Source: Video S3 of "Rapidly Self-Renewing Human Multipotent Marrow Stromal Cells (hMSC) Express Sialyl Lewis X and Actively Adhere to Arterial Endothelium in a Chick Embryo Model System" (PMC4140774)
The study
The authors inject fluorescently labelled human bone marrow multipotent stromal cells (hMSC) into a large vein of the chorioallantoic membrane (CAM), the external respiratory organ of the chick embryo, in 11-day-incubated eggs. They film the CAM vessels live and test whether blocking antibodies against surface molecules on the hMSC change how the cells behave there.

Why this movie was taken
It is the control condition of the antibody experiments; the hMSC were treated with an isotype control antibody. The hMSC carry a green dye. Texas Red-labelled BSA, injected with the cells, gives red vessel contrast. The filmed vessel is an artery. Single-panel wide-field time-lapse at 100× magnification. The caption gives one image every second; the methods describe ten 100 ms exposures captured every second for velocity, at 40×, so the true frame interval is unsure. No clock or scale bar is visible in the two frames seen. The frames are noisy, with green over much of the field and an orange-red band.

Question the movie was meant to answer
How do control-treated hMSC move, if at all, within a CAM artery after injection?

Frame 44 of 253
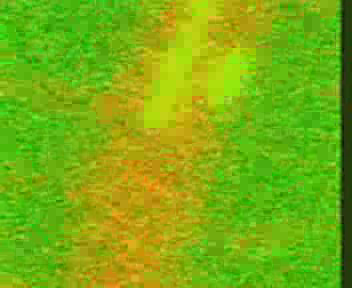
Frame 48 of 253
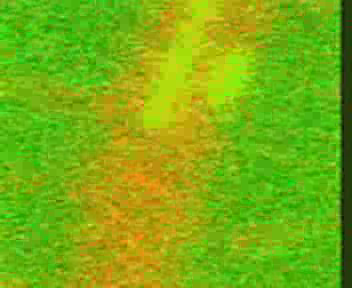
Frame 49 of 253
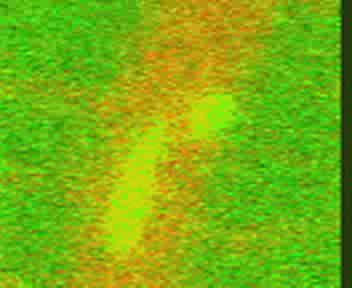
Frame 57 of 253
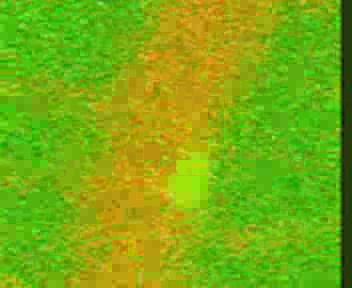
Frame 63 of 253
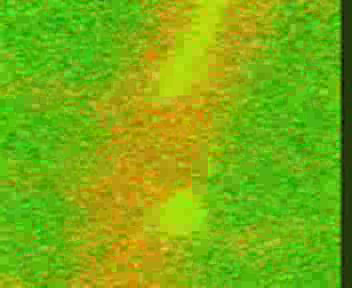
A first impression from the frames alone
A marginal hMSC lags cells nearer the axis about three- to sixfold, more than simple near-wall flow predicts. Seen: the slow cell moves about half to one diameter per exposure. Two mid-stream cells recorded in the same exposures leave long streaks and go roughly three to six times as far, so the heartbeat phase cannot explain the lag. Established: in an ideal parabolic profile, plasma about three-quarters of the way out lags the axis only about twofold. Inference: something adds drag, such as short-lived endothelial bonds, ordinary wall drag on a large cell, or a cell deeper against the wall than it looks. Fast and slow cells occur in the same vessel under the same control antibody, so a mean velocity over all cells would mix two modes of movement.

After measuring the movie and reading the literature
Stem cell at artery edge lags fast cells
In this chick artery one human stem cell moving along the vessel edge travelled about four to seven times less far than two mid-stream cells caught in the same exposures; a large cell drifting close to a wall could lag nearly that much without sticking, brief sticking cannot be ruled out, and the paper already describes both kinds of movement.

What cannot be tested comes first: there is no bead, no measured flow profile, no depth and no antibody-treated movie here, so the cause of the lag stays inferred. The other two movies are static z-stacks.

The lag itself is seen. The file repeats each camera image about four times, leaving about 60 true exposures. One edge cell shares two well-bounded exposures with two mid-stream cells, and in both it travels far less: 26-34 pixels against about 130, then 24 against 151. The ratios are about 4-7, a little above the reader's three to six. The pairs share the shutter, so heartbeat phase cannot cause the lag. A third axial cell, unpaired, moved only 80-101 pixels. A second edge cell late in the movie moved 12-60 pixels per exposure, without a fast partner. Streaks nearly join end to end, fitting the 100 ms exposures of the Methods.

The reader's step from lag to added drag is only partly sound. A twofold lag applies to plasma at the projected radius. This cell is about a quarter of the vessel's width. If it touches the wall, the undisturbed fluid at its centre already lags the axis 2.3-2.6-fold, and the drag of a nearby wall on a free sphere brings this to 3.3-6.5-fold. Such theory matches inert spheres in channels (PMC4968475). The reader did name wall drag as one option.

Several measurements speak against a wholly passive account. The second pair reaches above the passive range. The edge cell moved less when its partner moved more, so its slow steps are not a pulse. The second edge cell nearly halted for two exposures, while none of three axial cells fell below about 80 pixels when fully in view. I give passive near-wall flow about 55% for the first cell and brief adhesion about 35%; for the second cell's near-halt, contact is the better guess.

The source paper already reports the biology. Its caption says cells are free-flowing or rolling, its Methods separate them by a size-scaled critical velocity, Figure 6 plots average and rolling velocities separately, and blocking antibodies reduced the rolling share. What remains is one paired ratio and a caution: from the paper's averages the printed threshold is about 480 um/s, yet isotype rolling averages about 1000 um/s. Per-vessel values could differ or the formula be misprinted. Overall the lag is real and ordinary.

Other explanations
(1) Short-lived bonds or intermittent wall contact (rolling), about 35% for A, and favoured for B's near-halt. FOR: blocking SLeX or alpha4 cut the paper's rolling share from 34% to 9-15%; A slowed while its partners were faster; B fell from 60 to 12 px per exposure, whereas 0 of 3 tracked axial cells in this movie moved less than about 80 px in any unclipped exposure, and one axial cell varied little (about 92-101 px) over two successive unclipped exposures. AGAINST: no full stop by A; B has no simultaneous fast cell, so a flow slowdown is not excluded; few axial exposures were sampled.
(2) Cell deeper against the wall than it looks: probably contributes to either account; untestable in one plane.
(3) Heartbeat phase as the cause of the paired lag: rejected, 2 of 2 pairs share the exposure.
(4) Compression or repeated frames: rejected as cause of the lag; both cells lie in the same distinct exposures.
(5) Fast streak made of two cells: under 5%; end positions advance in step with streak length, though fast streaks carry more light.

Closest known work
Nearest: PMC4140774 (source, opened): same movie, cells already called free-flowing or rolling. Left over: only the paired ratio for one edge cell and the threshold comparison.
PMC4968475 (opened): inert spheres near a wall, theory, CFD and experiment agree for translational speed; same physics, but a 10 um sphere in a 100 um channel, no blood or pulsation.
PMC7933415 (opened): MSC in mouse lung arterioles moved at blood-flow speeds without rolling and stopped by obstruction; different vessels.
PMC3919751 (opened): leukocyte rolling in mouse veins, 4.6-61 um/s, below cell A's inferred 250 um/s; different cell and vessel.
PMC5663538 (opened, no relevant passage found).
PMC7928530 (simulated margination of tumour cells; abstract only).

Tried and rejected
An earlier reading, that A slows with the pulse every third exposure, was tested and dropped: its partners did not slow with it. Green-channel vessel edges failed in many rows; red edges were used, and R is approximate. Simple thresholding inflated cells, so straightened profiles were used. Several box fits hit their blur limit or had clipped cells; ratios therefore use end positions and half-maximum lengths over 30 settings. Trailing-end values for fast cells in u1, u11 and u15 are lower bounds, because the cell is cut by the field edge. Noise correlation did not cleanly separate duplicate exposures. A speed-against-radius profile was dropped: depth unknown. One script failed on a typing error, rerun in a check. Searches found no bead-matched study of MSC in CAM arteries.

